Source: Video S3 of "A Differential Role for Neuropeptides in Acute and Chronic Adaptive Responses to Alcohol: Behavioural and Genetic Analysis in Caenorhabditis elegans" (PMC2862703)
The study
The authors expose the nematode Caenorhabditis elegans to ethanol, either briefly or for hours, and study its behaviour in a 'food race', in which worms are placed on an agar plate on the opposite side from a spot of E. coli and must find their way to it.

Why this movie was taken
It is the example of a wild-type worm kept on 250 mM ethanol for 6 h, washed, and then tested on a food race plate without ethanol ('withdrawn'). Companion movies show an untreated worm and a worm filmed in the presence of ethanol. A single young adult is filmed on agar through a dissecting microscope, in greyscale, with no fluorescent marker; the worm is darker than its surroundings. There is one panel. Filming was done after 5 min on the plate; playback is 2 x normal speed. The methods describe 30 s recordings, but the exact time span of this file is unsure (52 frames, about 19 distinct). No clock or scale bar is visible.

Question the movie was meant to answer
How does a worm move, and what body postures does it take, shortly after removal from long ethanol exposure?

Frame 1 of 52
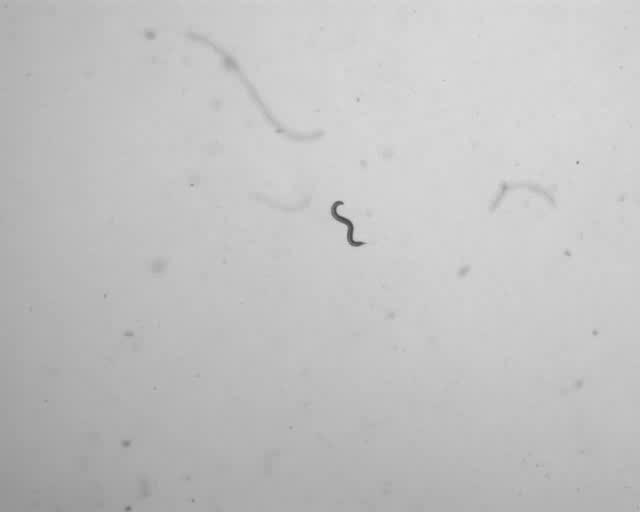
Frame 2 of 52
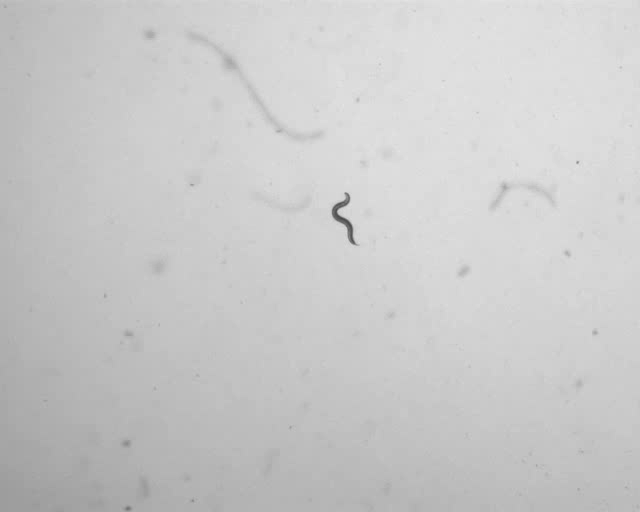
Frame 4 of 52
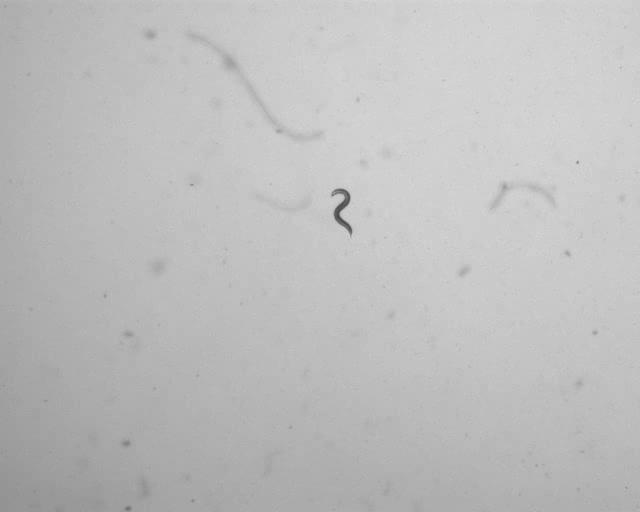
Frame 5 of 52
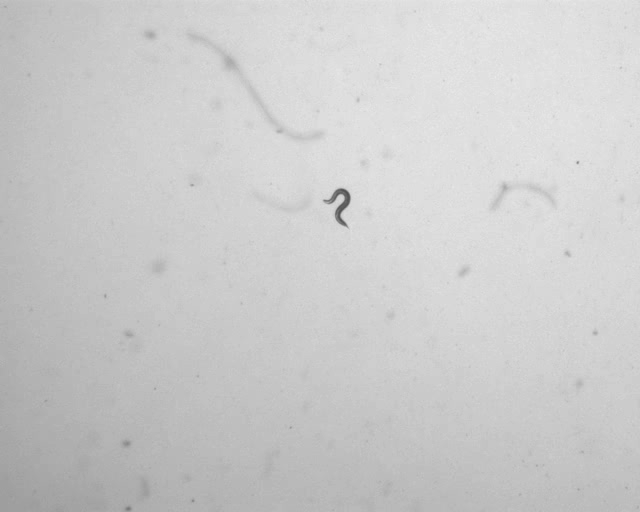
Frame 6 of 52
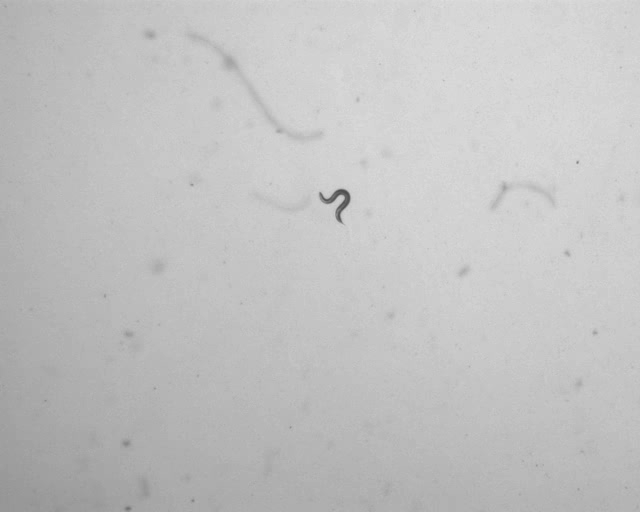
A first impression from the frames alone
Bends are too deep, but their order, spacing and tailward travel are preserved. Seen: near-hairpin bends form on alternating sides (frames 4, 6-7, 11, 13). They stay nearly fixed on the agar while the body slides through them, and they reach the tail. The body carries roughly the usual number of bends. The worm is therefore well coordinated but folded into a compact S, so it gains little net distance. The earlier notes put the deepest bend at typically about 145 degrees, against about 80 degrees in one untreated companion worm, with similar sliding per frame. Known: ethanol acts partly by opening the BK channel SLO-1, which lowers transmitter release. Inference: after 6 h, adaptation left unopposed by drug removal may raise motor output or delay its shut-off, without disturbing the pattern generator. This would be a withdrawal posture distinct from the limp or slow state of intoxication.

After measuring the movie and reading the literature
Alcohol-withdrawn worm bends too deeply, stays coordinated
In one film, a worm taken off alcohol after six hours bends its body about 1.7 times as sharply as the one untreated worm filmed, but its bends still run head to tail with near-normal spacing and little slipping, so it crawls properly along a needlessly winding path.

A crawling worm pushes forward by sending alternating bends from head to tail while each bend stays almost still on the agar. The question is whether removal from long ethanol exposure changes how deep those bends are, or breaks the pattern. The decisive test, tracking non-omega bends blind in many worms per treatment, cannot be run here: each film holds one worm.

For this movie the first reader was right. With loops removed, the deepest bend is typically 140, 146 and 125 degrees in three of three forward runs, against 81-82 in the one untreated worm and 56 in the one worm on ethanol. Drawn worms of known depth read a tenth low, so tracking did not create the difference. Half a wave occupies about 0.3 of the body in both animals, 96% of wave power travels tailward, and in frames 1-13 the body advances as far as the wave moves back. The cost is geometric: it gains 0.54-0.68 of the path it slides, against 0.80-0.84.

Several numbers count against a clean story. The extra bending is strongest in the front half, and the rear is not above every naive run. The second withdrawn wild type is also deep (144 degrees before coiling, 104 after), so depth repeats in two of two. Its pattern does not: after coiling its waves are shorter (0.22), it slips, and its typical interior bend is no deeper than naive. Preserved coordination is thus clear in one of two. The withdrawn egl-3 worm, which cannot process most neuropeptides, is shallower (102) but slightly above untreated egl-3 (83-93), so its film alone does not show absence.

The paper already reports the main point. It cites this movie for 'many spontaneous deep body bends', shows the posture in Fig 5, and plots in Fig 10 higher bendiness, relief by low ethanol and poorer path efficiency. Fig 11 shows no rise in egl-3 worms. These population data, not mine, support a true withdrawal posture. The BK-channel idea fares worse: slo-1 nulls still withdraw in the food race, though their bend depth was not measured. Raised motor output is untested.

What remains is small. The paper attributes exaggerated posture mainly to omega turns and says these worms appeared 'severely uncoordinated'; in this one animal ordinary crawling bends are deep too, and coordination is good. Steering neurons making half-finished omega turns could explain part of it, since bends are deepest near the head. Peptide pathways that deepen crawling bends are known, such as FLP-13 acting on the DVA stretch neuron, but no passage I read links them to ethanol withdrawal.

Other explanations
(1) Deep bends are incipient omega turns from head steering neurons (SMD/RIV/SMB, named by the paper). For: bends deepest near the head, omegas in the same film. Against: alternating bends through the trunk, 85% of frames 1-13 deep before the first omega. About 35%; overlaps the best explanation. (2) Washing or fresh transfer. Against: low ethanol lowers bendiness in washed withdrawn worms, and washed withdrawn egl-3 show no rise. Whether naive controls for posture were washed identically I did not establish. About 7%. (3) Hunger. Against: starved worms show no unaccompanied omegas and low ethanol worsens their race; their bend depth is not reported. About 10%. (4) Small body after 6 h ethanol (66 v 76 px). For: S7, equally short (68), bends somewhat more than naive egl-3. Against: it stays at 102 deg; S2 is 64 px and 56 deg, but intoxicated. About 7%. (5) Residual intoxication. Against: the intoxicated worm is flatter than naive. About 2%. (6) SLO-1 adaptation. Against: the null mutant; for: later work ties withdrawal speed and chemotaxis, not posture, to BK activity. About 10%. (7) Individual variation between single filmed worms. Against: population data in Fig 10. About 5% for depth, but open for the preserved pattern.

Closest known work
Nearest: PMC2862703 (the source, opened): same animals, deep bends, posture measure, low-ethanol relief, egl-3 requirement. What is left as new is only that in 1 worm the wave keeps its order, spacing and grip while its depth rises. PMC4646455 (opened, passages): frpr-4 overexpression deepens bends during locomotion via FLP-13 and the DVA neuron; no ethanol in the passages read. PMC12520774 (opened, passages): flp-15 loss increases bend amplitude and cites NLP-12 overexpression deepening bends; no ethanol withdrawal found. PMC11478065 (opened, passages): withdrawn worms slower, BK-dependent rescue; bend amplitude falls under acute ethanol; no deep withdrawal bends found. PMC13008063 (opened, keyword search): withdrawal chemotaxis, no posture found. PMC6150489 (abstract only): active RHO-1 in cholinergic neurons gives loopy locomotion. PMC12796780 (abstract only): withdrawal-induced bordering.

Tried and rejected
Tracking artefact: drawn worms read about 10% low, no false deepening. Repeated or spliced frames: all 52 differ. Omega contamination: loop frames removed, frames 1-13 stand alone. Body size as sole cause: weakened by S7 and S2, not excluded. Speed comparison: dropped, since movies of 52-152 frames may not share a frame interval. egl-3 withdrawn bending slightly more than egl-3 naive (102 v 83-93): not pursued as a finding, since the paper's 19-20 worms show no rise in posture measure, but kept as evidence against a clean absence. Path straightness as a marker of withdrawal: weak, since the withdrawn egl-3 worm is 0.73 and the last S3 run 0.68.

